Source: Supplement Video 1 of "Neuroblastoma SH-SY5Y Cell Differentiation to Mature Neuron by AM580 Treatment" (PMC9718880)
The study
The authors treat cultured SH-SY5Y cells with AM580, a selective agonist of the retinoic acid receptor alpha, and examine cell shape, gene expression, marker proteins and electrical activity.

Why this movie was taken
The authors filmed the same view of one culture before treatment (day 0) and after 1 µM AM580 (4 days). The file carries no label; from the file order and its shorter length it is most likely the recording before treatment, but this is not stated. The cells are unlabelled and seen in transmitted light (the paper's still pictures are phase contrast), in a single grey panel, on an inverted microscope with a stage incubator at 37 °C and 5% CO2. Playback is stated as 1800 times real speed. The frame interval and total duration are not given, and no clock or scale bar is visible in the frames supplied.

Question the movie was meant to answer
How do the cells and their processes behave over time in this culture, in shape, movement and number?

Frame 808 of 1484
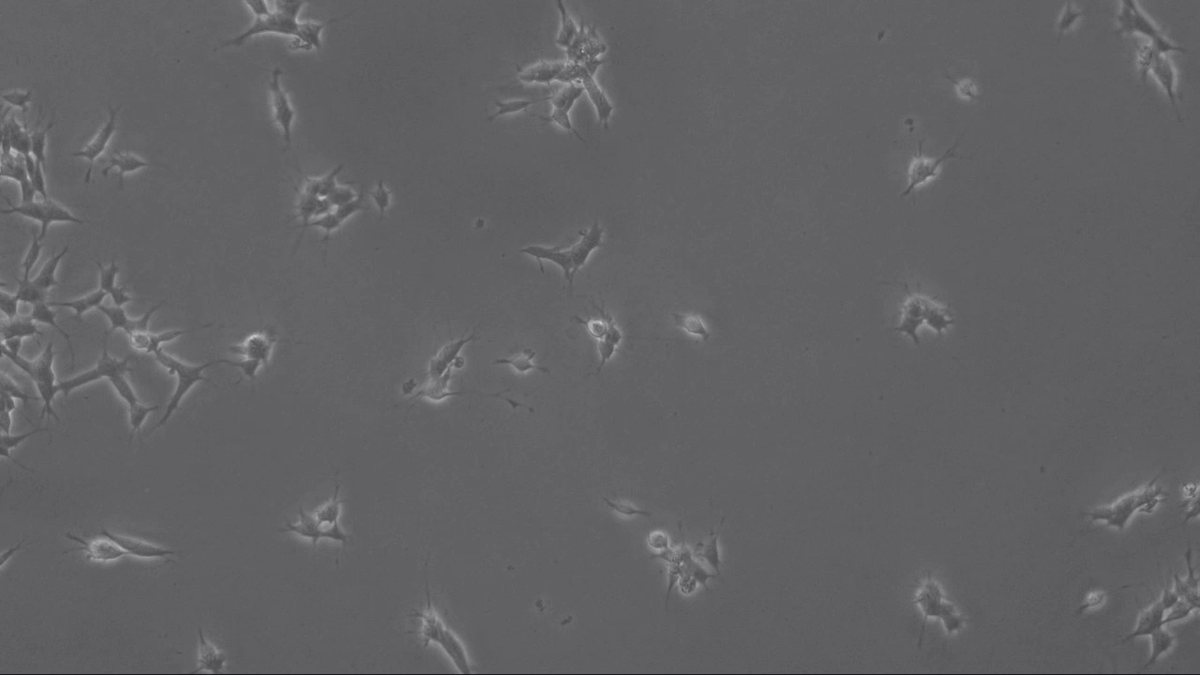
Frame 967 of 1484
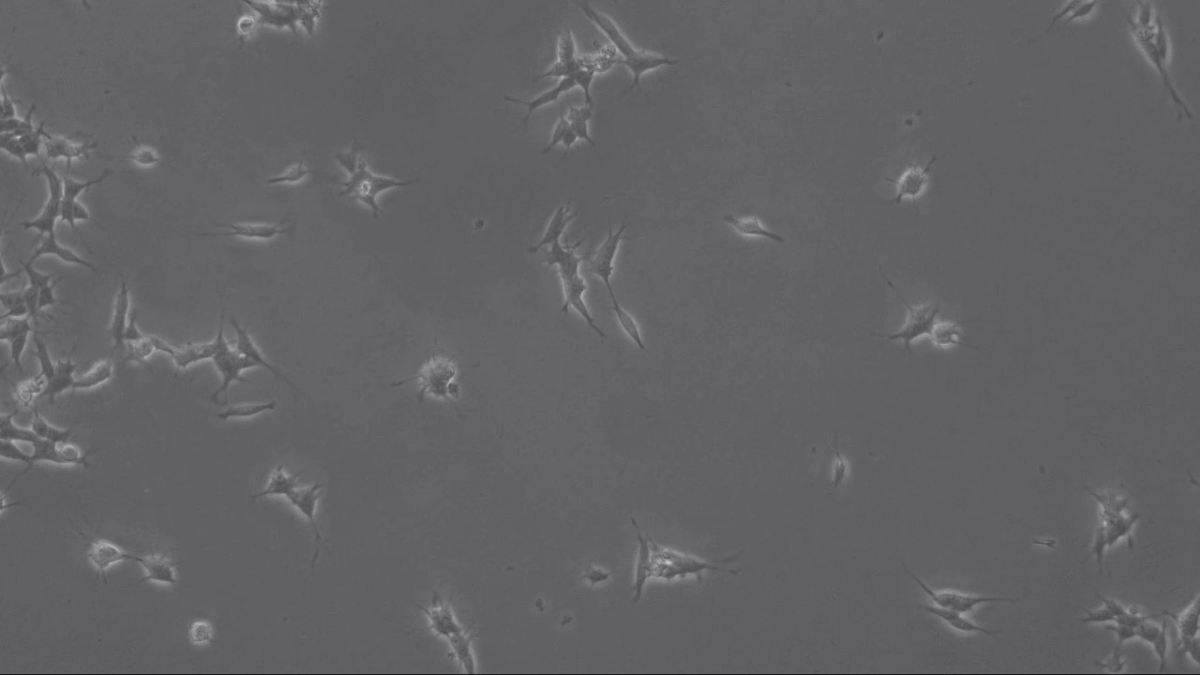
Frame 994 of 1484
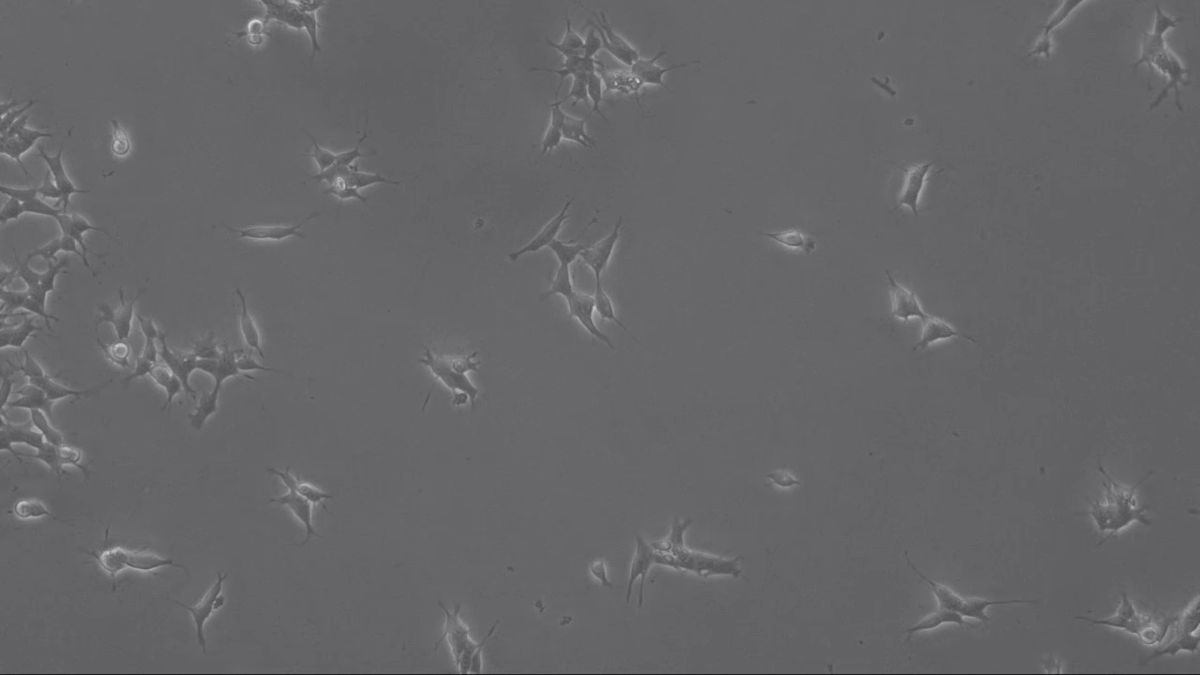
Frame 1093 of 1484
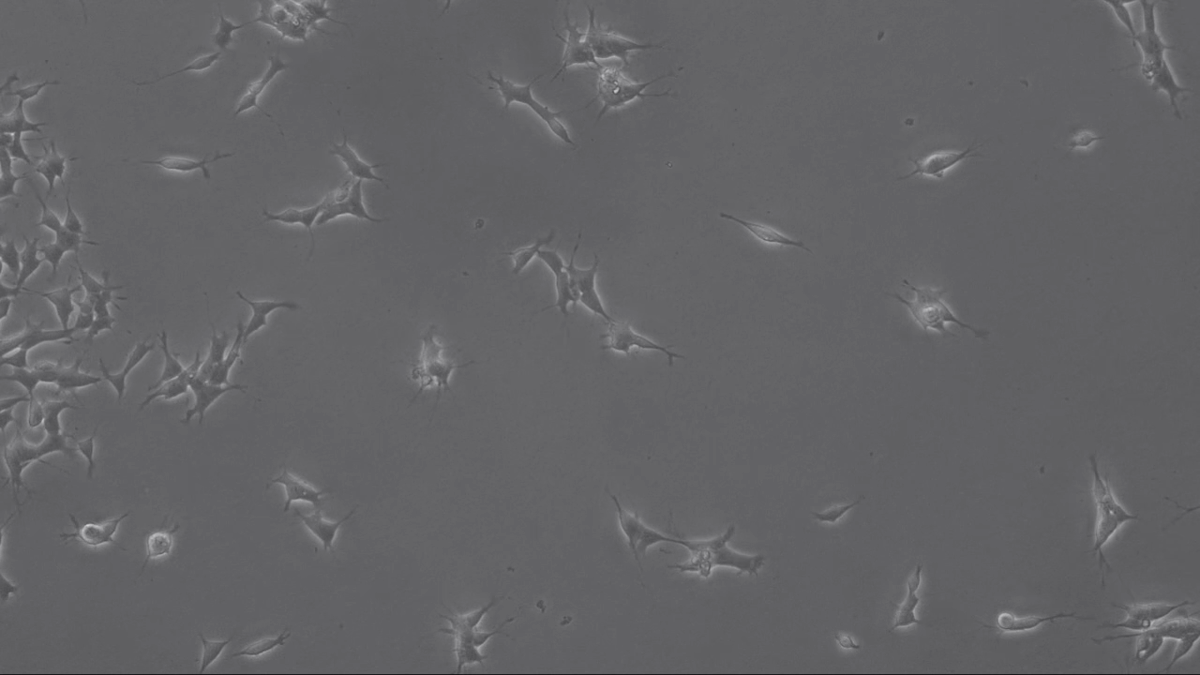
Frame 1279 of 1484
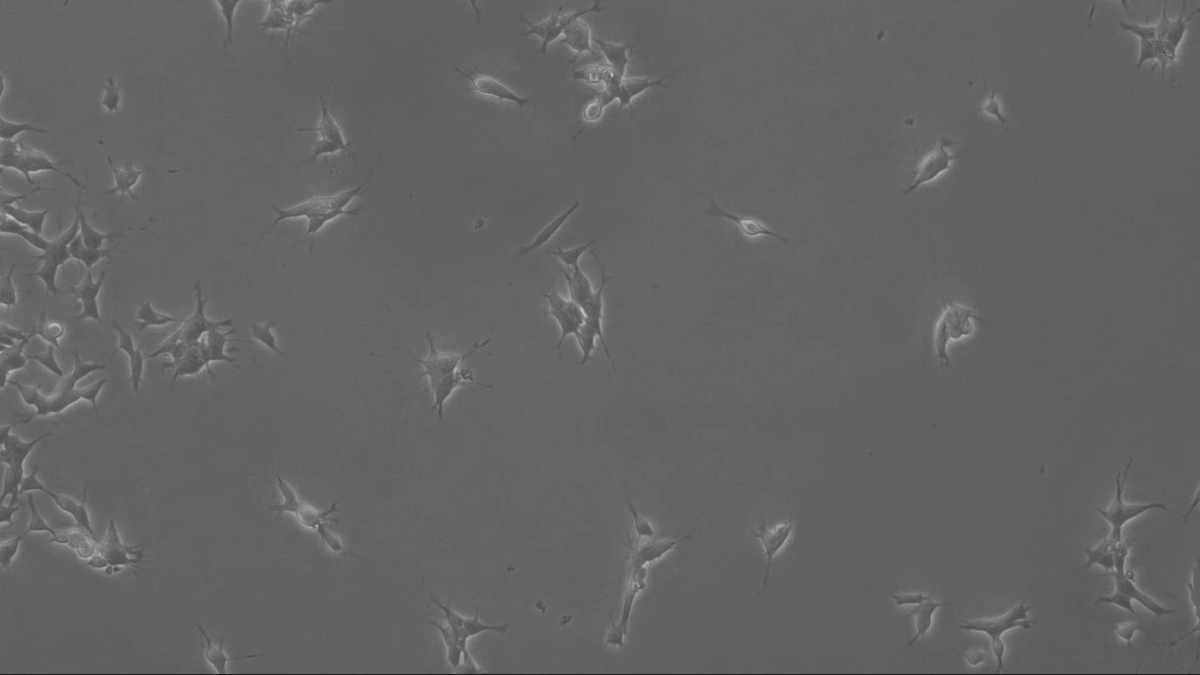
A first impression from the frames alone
One lone cell rounds several times, and its cleavage-like episode ends in a single outline. Frames show: this cell is rounded near 1059, spindle-shaped near 1093, pinched into two lobes at 1312 and one outline from about 1336, then rounded again near 1357 with its processes kept and a spindle at 1398. A small bright sphere near 805 may be the same cell earlier (inference). Established: failed cytokinesis leaves a binucleate cell, and repeated rounding can reflect aborted mitosis or weak adhesion. The repeated history in one cell is the unusual part.

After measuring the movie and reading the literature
A lone cell starts dividing, then stays one
One isolated neuroblastoma cell (1 of the 2 dividing cells that could be scored) rounded up, pinched into two lobes and returned to one outline that was never seen to part for about 25 hours, although whether it held one cell or two stacked sisters was not settled.

The test that would settle this, a nuclear or membrane label, cannot be run on these films. What follows is one outline in one cell.

That outline can be followed from about frame 718 to the end, so the bright sphere near 805 is the same cell. It contracts and brightens several times, then stretches again, with no cleavage where inspected. I read these as ordinary motility, and the rounding claimed at 1357 is weak.

One episode differs. From 1288 to 1309 the body is a bright sphere between two retained processes. At 1312 it pinches into two equal lobes; from 1324 they close, and by 1330-1333 there is one outline. It remains one in all 50 available frames from 1336 to 1483.

The first reader's refutation was that two daughters overlap and later part. The second film allows that test, because it appears to start on the same cells, shifted by about +64, -147 pixels. In 10-frame steps to frame 1341 the cell stays one outline. At 1361-1391, about 25.5 hours plus an unknown gap after the first cleavage, it forms three and then four lobes, closes to a sphere at 1401 and is a spindle at 1411. After 1451 a neighbour attaches and it can no longer be read.

Several results count against a single cell. Of 14 bright events only two could be scored. The other one divided into two cells that then looked like one spindle at 1462-1483 before showing as two again. A group to the right also hid its bodies for hours. The lone cell has recurring double process tips and one forked shape. Its four-lobed event lacked a bright sphere beforehand, so it may not be mitosis. Size and solidity do not discriminate. In favour, the control pair showed itself within an hour or two, and the lone cell did not over a day.

I put failed cytokinesis at about 0.55 and stacked sisters at about 0.38. Cause is untested, and nothing ties the event to AM580. The nearest paper I opened, PMC4891019, describes daughters re-fusing into a binucleate cell, and four products of a multipolar division fusing into one, in fibre-treated lines. What is left as new is the cell line and both steps in one tracked cell. The source paper mentions only "some cell division"; Figs 1 and 5 and the supplementary blot do not show the event. It is one new case of a known kind.

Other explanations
1. Division completed and two sisters lie stacked: about 0.38. FOR: control cell (785,498) pinched at 1408, was two cells at 1426-1447, looked like one spindle at 1462-1483, and was two again at MOESM3 41. The group at (940,320) looked like one outline for hours after a division at 349 and later opened into two bodies at 772 and 994; it already held a neighbour, so it is a weaker control. Doubled tips and the fork fit. AGAINST: the control pair showed itself within about 20 min and again within 1-2 h; this cell did not in about 25 h. Four lobes at once would need near-synchronous sisters.
2. The four-lobed event alone is blebbing or several clumped cells rounding, not mitosis: about 0.4. FOR: no metaphase sphere at 10-frame sampling. AGAINST: discrete, similar-sized lobes and rapid recompaction.
3. The 1312 lobes are a bleb or a passing cell: below 0.05.
4. Splice, focus or drift artefact: below 0.02.

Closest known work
PMC4891019, OPENED by passages: chrysotile-treated RPE-1 and LC-HK2 cells. Its Fig. 3 text describes daughters that re-fuse into a binucleate cell after 3-7 h, and a multinucleated cell that entered multipolar mitosis, "divided into 4 daughter cells that fused" into one. Same: both steps seen here. Different: fibre-induced, other lines, chromatin label in LC-HK2, and regression here took about 10-20 min, before the lobes parted, not hours. Left as new: only the cell line, no stated inducer, and both steps apparently in one tracked cell.
PMC5355243, abstract only: binucleated intermediates after cytokinesis failure dividing bipolar or multipolar.
PMC9957731, abstract only: restitution multipolar endomitosis in giant cancer cells.
An SH-SY5Y division search returned no such report; one search is not proof of absence.

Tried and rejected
Repeated rounding as repeated mitosis: rejected, brief and without cleavage where inspected. The 1357 event as a second mitotic rounding: rejected (p98 about 46 against 81). Outline solidity as a two-body test: medians 0.87 before, 0.82 after in main (the direction two bodies would give), 0.87 in MOESM3; not diagnostic. Area growth: small, not diagnostic. A failure rate from the 14 bright events: only 2 scoreable. Counting nuclei: not resolved; Fig. 5 does not help. Following past MOESM3 1451: a neighbour attaches. Segmentation runs 28 and 30 gave no result; replaced by a check.

